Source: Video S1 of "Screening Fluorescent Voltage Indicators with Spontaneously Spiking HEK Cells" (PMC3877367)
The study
The authors made a clonal HEK 293 line stably expressing the voltage-gated sodium channel NaV1.3 and the inward rectifier potassium channel KIR2.1, with no fluorescent selection markers, and tested its use for comparing voltage-sensitive dyes and protein voltage indicators.

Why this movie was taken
It is part of the basic description of the electrical behaviour of this line in culture. A monolayer was stained with the voltage-sensitive dye VF2.1.Cl (488 nm excitation, emission above 510 nm) and imaged at room temperature on a wide-field microscope with a 4x objective. The time-averaged fluorescence was subtracted from every frame and contrast was scaled, so grey level shows change in dye fluorescence (brighter = more positive voltage), not cell shape. Single panel. Acquisition was at 100 Hz and playback is slowed 5-fold; no clock is printed, and 10 ms per frame is likely but not stated. The stated field is 3 x 6 mm, but the file is 75 x 100 pixels, so the exact scale is unsure.

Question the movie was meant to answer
How is membrane voltage distributed over the monolayer in space and time?

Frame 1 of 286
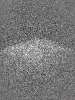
The monolayer is a sheet of HEK 293 cells made excitable with two channels. KIR2.1 holds each cell near the potassium equilibrium potential, and NaV1.3 opens on depolarization and drives a fast regenerative upstroke before inactivating. KIR2.1 passes less outward current once a cell is depolarized, so the spike can outlast the sodium current, and the cell then drifts back to rest. HEK cells are known to be coupled by endogenous gap junctions, so a firing cell can bring its resting neighbours to threshold. VF2.1.Cl sits in the plasma membrane and brightens with depolarization, so the movie tests whether the cells fire independently, together or in sequence.

At this moment the sheet is already active and spatially organized: a broad, arched band of cells spanning the monolayer is depolarized relative to its own time average, while cells on either side are nearer to or below theirs. Since the band is probably many cells deep, neighbours seem to share a voltage state. Its convex edge is abrupt and its other side fades gradually, as expected if a fast sodium upstroke leads and slower repolarization trails. That predicts travel toward the convex side, but one frame cannot show movement. The fine speckle is mostly noise, not single-cell firing.

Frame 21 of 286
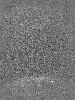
The cells are firing in sequence: the depolarized band advanced toward its convex side, confirming the predicted direction. The front covered roughly 30% of the field's long axis in 20 frames at a nearly constant rate, about 1 cm/s if the stated scale and 10 ms per frame hold. Steady advance fits regenerative conduction, each cell's NaV1.3 current probably passing through gap junctions to bring the next to threshold; passive spread or a diffusing signal should fade or slow.

Behind the front, cells in the middle of the sheet have gone from above their average to below it, so they have repolarized, presumably through KIR2.1, which would also let sodium channels recover. The first wave is now faint at the far side, while a second band has entered from the opposite edge and is moving the same way. The sheet is therefore being re-excited, by a pacemaking region or a re-entrant circuit outside the field; this view cannot distinguish them.

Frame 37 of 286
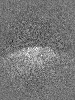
The second wave has carried into the middle of the sheet, so cells that fired and repolarized in the first wave are firing again. This supports the earlier inference that KIR2.1-driven repolarization restores enough NaV1.3 from inactivation to sustain conduction. The front advanced about 30% of the long axis in 16 frames, with no clear slowing, again near 1 cm/s under the same assumptions. Its central cells still lead the flanks.

Behind the front, cells stay above their average across nearly a third of the sheet; those nearer the entry edge have returned close to or below theirs. Depth divided by speed gives about 0.17 s above average. The decline is gradual rather than a held plateau, so the spike is better described by its half-height, which each cell falls through roughly 0.13 s after firing. That is still much longer than a typical sodium current, as expected if KIR2.1 passes little outward current at depolarized voltages. The brighter band need not mean larger spikes: the subtraction does not correct for uneven dye or illumination, and noise is also stronger centrally. Cells ahead remain below average, probably rested and excitable.

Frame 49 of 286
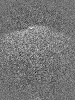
The second wave is still conducting cell to cell without visible failure. Its front advanced a little over 20% of the long axis in 12 frames, again near 1 cm/s under the same assumptions. The band has become dimmer and more uniform, but a steady speed argues against a failing spike. The cells now firing probably give less dye signal, because of uneven staining or illumination, although a somewhat smaller depolarization is possible.

Cells that were just behind the front at the previous frame have lost most of their signal in 0.12 s but still sit above their average, at about a quarter of their earlier brightness. Repolarization is therefore a slow slope, not a sharp return, and only cells that fired earlier, nearer the entry edge, have dropped below average. Depolarization now reaches nearly the full width of the sheet, with both flanks trailing the centre. This arc could come from a source beyond the entry edge, or from slower conduction along the flanks.

A faint brightening at the middle of the entry edge may be a third wave arriving, but it is barely above noise.

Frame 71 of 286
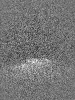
A third wave is conducting through the sheet, which confirms that the faint brightening at the entry edge was its arrival. The second wave meanwhile reached the far edge without visible block. The third front has advanced about 28% of the long axis over the last 15 frames, again near 1 cm/s under the same assumptions, into cells below their average that have probably recovered their NaV1.3 channels.

Using the earlier positions, cells partway in from the entry edge fire again after roughly 40 frames, about 0.4 s. Each cell takes about 0.13 s to fall to half height but close to 0.25 s to repolarize almost fully, so it is near rest for only about the last 0.15 s of the cycle. That is evidently enough for NaV1.3 to recover sufficiently for conduction, though not necessarily completely. Similar direction and arc suggest one persistent source, but a pacemaker and re-entry both remain possible.

The band is dim near the entry edge and brightens toward the middle, as the second wave did. This repeat favours place-dependent dye signal or illumination over a weakening spike, though local differences in depolarization are not excluded.

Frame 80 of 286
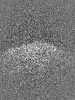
The third wave is still conducting regeneratively through the middle of the sheet. Its front advanced about 17% of the long axis in 9 frames with no pause or slowing, again near 1 cm/s under the same assumptions. Each newly recruited row of cells goes from below to above its average within two or three frames, consistent with a fast NaV1.3 upstroke driving the still-resting cells ahead.

The flank cells advanced about as far as the central ones, so their lag of roughly 0.05 s is preserved. That gives no sign of progressively slower conduction along the sides here, though central cells could be pulling slower flanks along through electrical coupling.

The cells that formed the front at the previous frame have fallen to roughly half their peak after 0.09 s, while depolarization persists over about 30% of the sheet. Both fit a spike that declines steadily from its peak and passes its average about 0.17 s after firing. No fourth wave is clear at the entry edge; at the repeat interval estimated earlier, it would not be due quite yet.

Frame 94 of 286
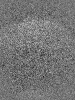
The sheet now carries two waves: the third is conducting through its far part while a fourth is being launched at the entry edge. That new depolarization, first in cells at the middle of the edge and now about 10% of the long axis inside, came roughly 40 frames after the third wave's arrival, as predicted. The regular 0.4 s interval points to a persistent periodic source, whether pacemaker or re-entry.

The third front advanced about 23% of the long axis in 14 frames without slowing, again near 1 cm/s under the same assumptions. The fronts lie about 70% of the long axis apart, matching speed times interval. Between them, mid-sheet cells have repolarized below their average, presumably with NaV1.3 recovering as KIR2.1 restores rest.

The third wave has dimmed in the same region as the second, yet kept its speed, which again favours local differences in dye signal over failing excitation.

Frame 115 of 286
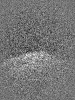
The fourth wave has conducted from near the entry edge into mid-sheet, while the third reached the far edge and faded there without visible block. The fourth front covered about 38% of the long axis in 21 frames at a steady rate, again near 1 cm/s under the same assumptions. Each row of cells was therefore recruited as reliably as in earlier cycles, with no sign that NaV1.3 availability is declining.

Cells at the front go from well below to well above average over a strip about 4% of the long axis deep, perhaps a quarter of a millimetre or a dozen cells. The upstroke at any one place takes two or three frames, so part of that depth is the front moving during exposure, and regenerative sodium current may take over within fewer cells. Both flanks trail the centre by about 0.05 s, one of them faintly because it gives little dye signal.

Mid-sheet cells show the strongest dips before firing, the strongest brightening after, and the most noise. This fits more collected dye light there, though larger voltage swings could contribute. No fifth wave has entered; at the 0.4 s interval, none is due yet.

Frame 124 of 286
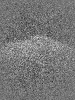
The fourth wave is still conducting regeneratively, now into cells beyond mid-sheet. Its central front advanced about 16% of the long axis in 9 frames without a pause, again near 1 cm/s under the same assumptions. Both flanks moved about as far, so the arc travels nearly unchanged.

Cells that formed the front at the previous frame have fallen to somewhat under half their peak about 0.09 s after firing, and those nearer the entry edge have dipped below average. Repolarization therefore follows the front at a similar pace, keeping the depolarized band about 30% of the sheet deep. KIR2.1 is presumably restoring rest there, letting NaV1.3 recover before the next wave. No fifth wave is clear yet, though the 0.4 s interval predicts one soon.

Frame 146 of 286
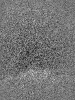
The sheet has completed another cycle: the fourth wave conducted to the far edge, leaving only a faint trace there, while a fifth has entered and now leads through cells about 30% of the long axis inside. It passed the 10% mark about 41 frames after the fourth wave did, so the source still repeats every 0.4 s. Both fronts kept advancing, again near 1 cm/s under the same assumptions, with central cells leading.

Between the waves, mid-sheet cells fell progressively below their average. The fall is slow: a cell reaches its floor about 0.25 to 0.3 s after firing, presumably as KIR2.1 draws it toward the potassium equilibrium potential, and then stays level until the next front. Cells just ahead of the new front are among the lowest partly because they have had longest to repolarize and partly because dye signal is strongest there. The level floor shows no upward drift before the front arrives, although noise could hide a small one. This suggests that these cells are not pacing themselves but fire when driven by depolarized neighbours. The distant source could still be a pacemaker or re-entry.

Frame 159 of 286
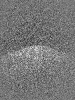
The fifth wave is conducting regeneratively into mid-sheet. Its front advanced about 23% of the long axis in 13 frames at an even pace, again near 1 cm/s under the same assumptions, with the flanks still trailing the centre. At that speed it would cross about 0.1 mm per frame, perhaps five to seven HEK cells, leaving only 1–2 ms for each to charge its neighbour to threshold and for that neighbour's NaV1.3 to open. The abrupt edge noted earlier is therefore partly limited by camera timing, so it cannot show how deep the coupling current reaches.

Depolarization is often strongest close to the front and lower behind it. Cells followed at one place show the same order in time, peaking two or three frames after the upstroke begins and then declining without a plateau, although the changing bright flecks are mostly noise. This suggests an early sodium-driven peak followed by decline as NaV1.3 inactivates. Cells that led the front at the previous frame have fallen most of the way to their average in 0.13 s. Cells beyond the front remain repolarized, and no sixth wave is due yet.

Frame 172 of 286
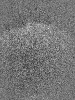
The fifth wave is conducting into the far part of the sheet while the cells behind it reset. Its front advanced about 22% of the long axis in 13 frames without a pause, again near 1 cm/s under the same assumptions, and both flanks kept pace. A central group now leads one flank by a sharper step, perhaps from local differences in coupling or excitability, though noise blurs this edge.

Cells that led the front at the previous frame have faded to near their average, and a broad mid-sheet region behind them has fallen below it. At this speed, those lowest cells fired roughly 0.2–0.25 s ago. Mid-sheet dye signal is also sinking slowly from cycle to cycle, probably by bleaching, so cells there now cross their average earlier without repolarizing faster. KIR2.1 probably helps finish the fall: its block by intracellular magnesium and polyamines gives it a hump-shaped current–voltage curve, so its outward current grows partway through repolarization [PMC4683409].

A faint brightening at the middle of the entry edge is probably the sixth wave, barely above noise but on time for the 0.4 s interval.

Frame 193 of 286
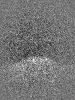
The sixth wave is conducting through rested cells into the middle of the sheet, confirming that the faint brightening at the entry edge was its arrival. It passed the 10% mark about 40 frames after the fifth wave did and has since covered roughly a third of the long axis in about 18 frames, again near 1 cm/s under the same assumptions. The fifth wave reached the far edge and faded there without visible block.

Cells just ahead of the front, last excited nearly 0.4 s ago, are among the lowest in the sheet; slow loss of dye signal in mid-sheet makes them look lower than in earlier cycles. They show no clear upward drift until the front takes them abruptly above average, again favouring driven firing over local pacing. NaV1.3 has presumably recovered well by then.

At this speed, 0.4 s corresponds to about 70% of the long axis, some 4 mm. A re-entrant loop of that length could probably fit in the surrounding culture. Cells would be past half repolarization about 1.4 mm behind the front and almost fully repolarized at about 2.5 mm, leaving room for recovery. A pacemaker remains possible.

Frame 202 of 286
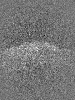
The sixth wave is conducting past mid-sheet, with rested cells still being recruited in order. Its central front advanced about 15% of the long axis in 9 frames without a pause, again near 1 cm/s under the same assumptions.

Both flanks kept pace and still fire about 0.04–0.05 s after the centre at the same level, so the arc has not flattened. A circular wave spreading from a nearby source should flatten as it travels, so slower conduction along the flanks probably helps to hold this shape. In other excitable tissues, a strongly convex front is slowed because each firing cell must charge more resting neighbours; the steady speed here suggests the curvature is too gentle for that load to matter much.

Cells at the previous front have fallen to somewhat under half their peak in 0.09 s, and some farther back have dipped below average, the same time course as in earlier waves. No seventh wave is visible, and none is due yet.

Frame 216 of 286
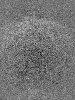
The sheet again carries two waves: the sixth is conducting through its far part while the seventh enters, first as a faint depolarization of cells at the middle of the entry edge. It reached about the 10% mark some 40 frames after the sixth did, so the source still repeats near 0.4 s.

The sixth front advanced about 24% of the long axis in 14 frames without a pause, again near 1 cm/s under the same assumptions, with its flanks still trailing the centre.

Cells at the previous front have faded to about their average, and mid-sheet cells behind them have fallen well below it, partly because the dye signal there has been sinking slowly. In other excitable tissues, waves arriving before recovery is complete often alternate in duration or speed from beat to beat. No such alternation is visible here: intervals stay at 40–41 frames and the spike's half-duration at about 0.13 s from wave to wave, supporting ample NaV1.3 recovery between waves.

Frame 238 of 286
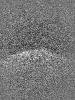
The seventh wave is conducting into mid-sheet, while the sixth reached the far edge without visible block and the cells it excited have repolarized. The seventh front advanced about 39% of the long axis in 22 frames at a steady rate, again near 1 cm/s under the same assumptions. The cells therefore still conduct reliably after many firings, with no sign of accumulating NaV1.3 inactivation.

Depolarization is strongest in a rim about a tenth of the sheet deep behind the front. Cells that led the front 7 frames ago already look dimmer, as in earlier waves when the same cells are followed through their spike. The peak and decline are therefore real in time and fit a sodium-driven peak followed by a falling phase, although entry into the region of strongest dye signal adds to the contrast.

Both flanks trail the centre by a similar 0.04–0.05 s, as in earlier waves, so the cause is probably a fixed property of the sheet or of the wave's path. Cells near the entry edge are back near average, and no eighth wave is due yet.

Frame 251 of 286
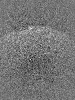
The seventh wave is conducting through rested cells in the far half of the sheet. Its front advanced about 23% of the long axis in 13 frames at an even pace, again near 1 cm/s under the same assumptions, and both flanks kept up with the leading centre.

Cells just behind the front are still somewhat brighter than those deeper in the band, although the front has now left the region of strongest dye signal. Position alone would favour the deeper cells, so this supports an early peak, probably driven by NaV1.3, followed by lower depolarization.

Cells that led the front at the previous frame have faded to about their average, and those farther back in the centre look far below it. The deep central low and the narrower band do not mean faster or deeper repolarization: the spike's half-duration is unchanged, while mid-sheet dye signal has sunk over the recording, probably by bleaching. The same drift makes central cells seem to repolarize before the flanks by more than their earlier firing explains. No eighth wave is clear, and it is due within several frames.

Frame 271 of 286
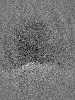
The sheet has begun another cycle: the eighth wave is conducting into mid-sheet, and the seventh reached the far edge and faded without visible block. The eighth front passed the 10% mark about 40 frames after the seventh and has since covered roughly 28% of the long axis in 16 frames, again near 1 cm/s under the same assumptions. Neither interval nor speed has drifted detectably, so source and conducting cells both seem stable over this recording.

The cells between the waves show how long rest lasts. At this speed, those now below average fired roughly 0.2 to nearly 0.4 s ago. KIR2.1 presumably holds them there until coupling current arrives, giving NaV1.3 time to recover, and they show no independent firing before the front. Their unusual darkness is probably not extra hyperpolarization: mid-sheet dye signal has sunk slowly over the recording, and the centre also dims abruptly and all at once at this frame, too widespread for a travelling voltage change.

Cells just behind the front again form a bright rim; the early peak is real, but entry into the region of strongest dye signal exaggerates it.

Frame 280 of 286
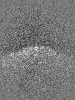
The eighth wave is conducting through mid-sheet, with resting cells still recruited in order. Its front advanced about 16% of the long axis in 9 frames without a pause, again near 1 cm/s under the same assumptions, and both flanks kept pace behind the centre.

The bright rim travelled with the front, while cells that formed it at the previous frame have fallen to about a third of their brightness above average, and some nearer the entry edge to just below it. The central band looks shallower than in early waves only because the dye signal there has sunk; measured from its own resting floor, the spike keeps nearly the same height and half-duration. This supports an early peak, probably driven by NaV1.3, followed by a steady decline.

At the 0.4 s interval, the ninth wave would enter only after the recording ends. The movie therefore shows a sheet whose voltage is locally shared but sequential over millimetres, driven by a steady source whose nature, pacemaker or re-entry, remains unresolved.

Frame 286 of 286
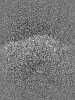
The eighth wave is still conducting as the recording ends, with cells beyond mid-sheet recruited in order. Its front advanced about 11% of the long axis in 6 frames without a pause, again near 1 cm/s under the same assumptions. The centre still leads both flanks, and on one side it does so by a fairly sharp step, perhaps from local differences in coupling or excitability.

Central cells at the previous front, now about 0.06 s past firing, have dimmed but mostly remain above average, as expected for cells that take about 0.13 s to fall to half height, with KIR2.1 probably completing repolarization. Cells deeper in the band already read below average only 0.15–0.2 s after firing; in early waves the same cells were still above it at that stage. The difference is the slow loss of mid-sheet dye signal, not a shorter spike. The bright rim has become less distinct as the front moves out of the region of strongest dye signal; the early peak is still expected there, but its sodium-channel origin is inferred. No ninth wave has entered, consistent with the 0.4 s interval.

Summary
Each HEK cell rests near the potassium equilibrium potential through KIR2.1. NaV1.3 fires a fast upstroke when current, probably through endogenous gap junctions, depolarizes the cell. Its own current then excites the next cell, so firing spreads as a travelling wave. In other work, HEK cells lose coupling when Cx43 and Cx45 are deleted [PMC11346430], and a gap-junction blocker stops repeated waves in similar spiking HEK sheets [PMC13710161].

The recording lasts about 2.9 s at an assumed 10 ms per frame. The first wave was already crossing the sheet at frame 1. Seven more entered from the same edge every 40–41 frames (0.4 s), and the eighth was past mid-sheet at frame 286. Each arched front advanced about 1.8% of the long axis per frame without visible block. That is near 1 cm/s if the long axis is 6 mm, or 0.7 cm/s if instead the short side is 3 mm, because the file's shape does not match the stated field. Cells rose in two or three frames, fell to half height in about 0.13 s and were almost fully repolarized by 0.25 s. They then stayed level until the next wave. Speed, interval, direction and spike duration did not drift detectably, so NaV1.3 presumably recovered enough in every cycle.

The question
Voltage is shared among nearby cells but differs over millimetres, as a repeating wave. An abrupt depolarized front is followed by a graded repolarizing tail and a broad stretch of low voltage. Frame 1 shows this profile, and frames 1 to 21 show it moving. Frames 80, 159 and 286 show the same pattern in later waves, and frame 216 shows two waves with repolarized cells between them.

The movie clearly answers how voltage changes are arranged in space and time. It answers only partly for voltage itself: mean subtraction hides absolute resting level and spike height, uneven dye signal may explain the strong centre, and single cells are unresolved. Mid-sheet signal also sinks through the recording, probably by bleaching, so the deepening central low in late frames is not evidence of growing hyperpolarization. The movie does not show the source or the coupling mechanism.

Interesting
1. The source keeps a steady 0.4 s rhythm through eight waves. The rhythm is well supported; the source lies outside the field. Re-entry is the likelier guess: a companion recording of this line (Video S2) shows a spiral wave turning about every 38–39 frames, close to this interval. That was not seen here, and a pacemaking patch is not excluded. Image the whole dish, or cut the sheet along a suspected circuit: a circuit should stop, while an intact pacemaker should continue.

2. Cells sink to a level floor and show no upward drift before the front, suggesting driven rather than spontaneous firing. The floor stays flat for about 0.1 s when cycles are averaged, so confidence is fairly good, although a very small drift could be missed. Isolate small islands of cells and record whether they fire, then pace them at shortening intervals to measure recovery.

3. The flanks trail the centre by about 0.05 s in mid-sheet, much the same in every wave. The arc does not flatten as it travels, and one flank falls further behind toward the far edge, though its signal is weak there. A circular wave from a nearby source should flatten, so slower conduction along the flanks, through lower coupling or cell density, probably contributes. The lag is well supported, the cause is not. Pace the same sheet from several sides, then partly block gap junctions: a local defect should stay in place.

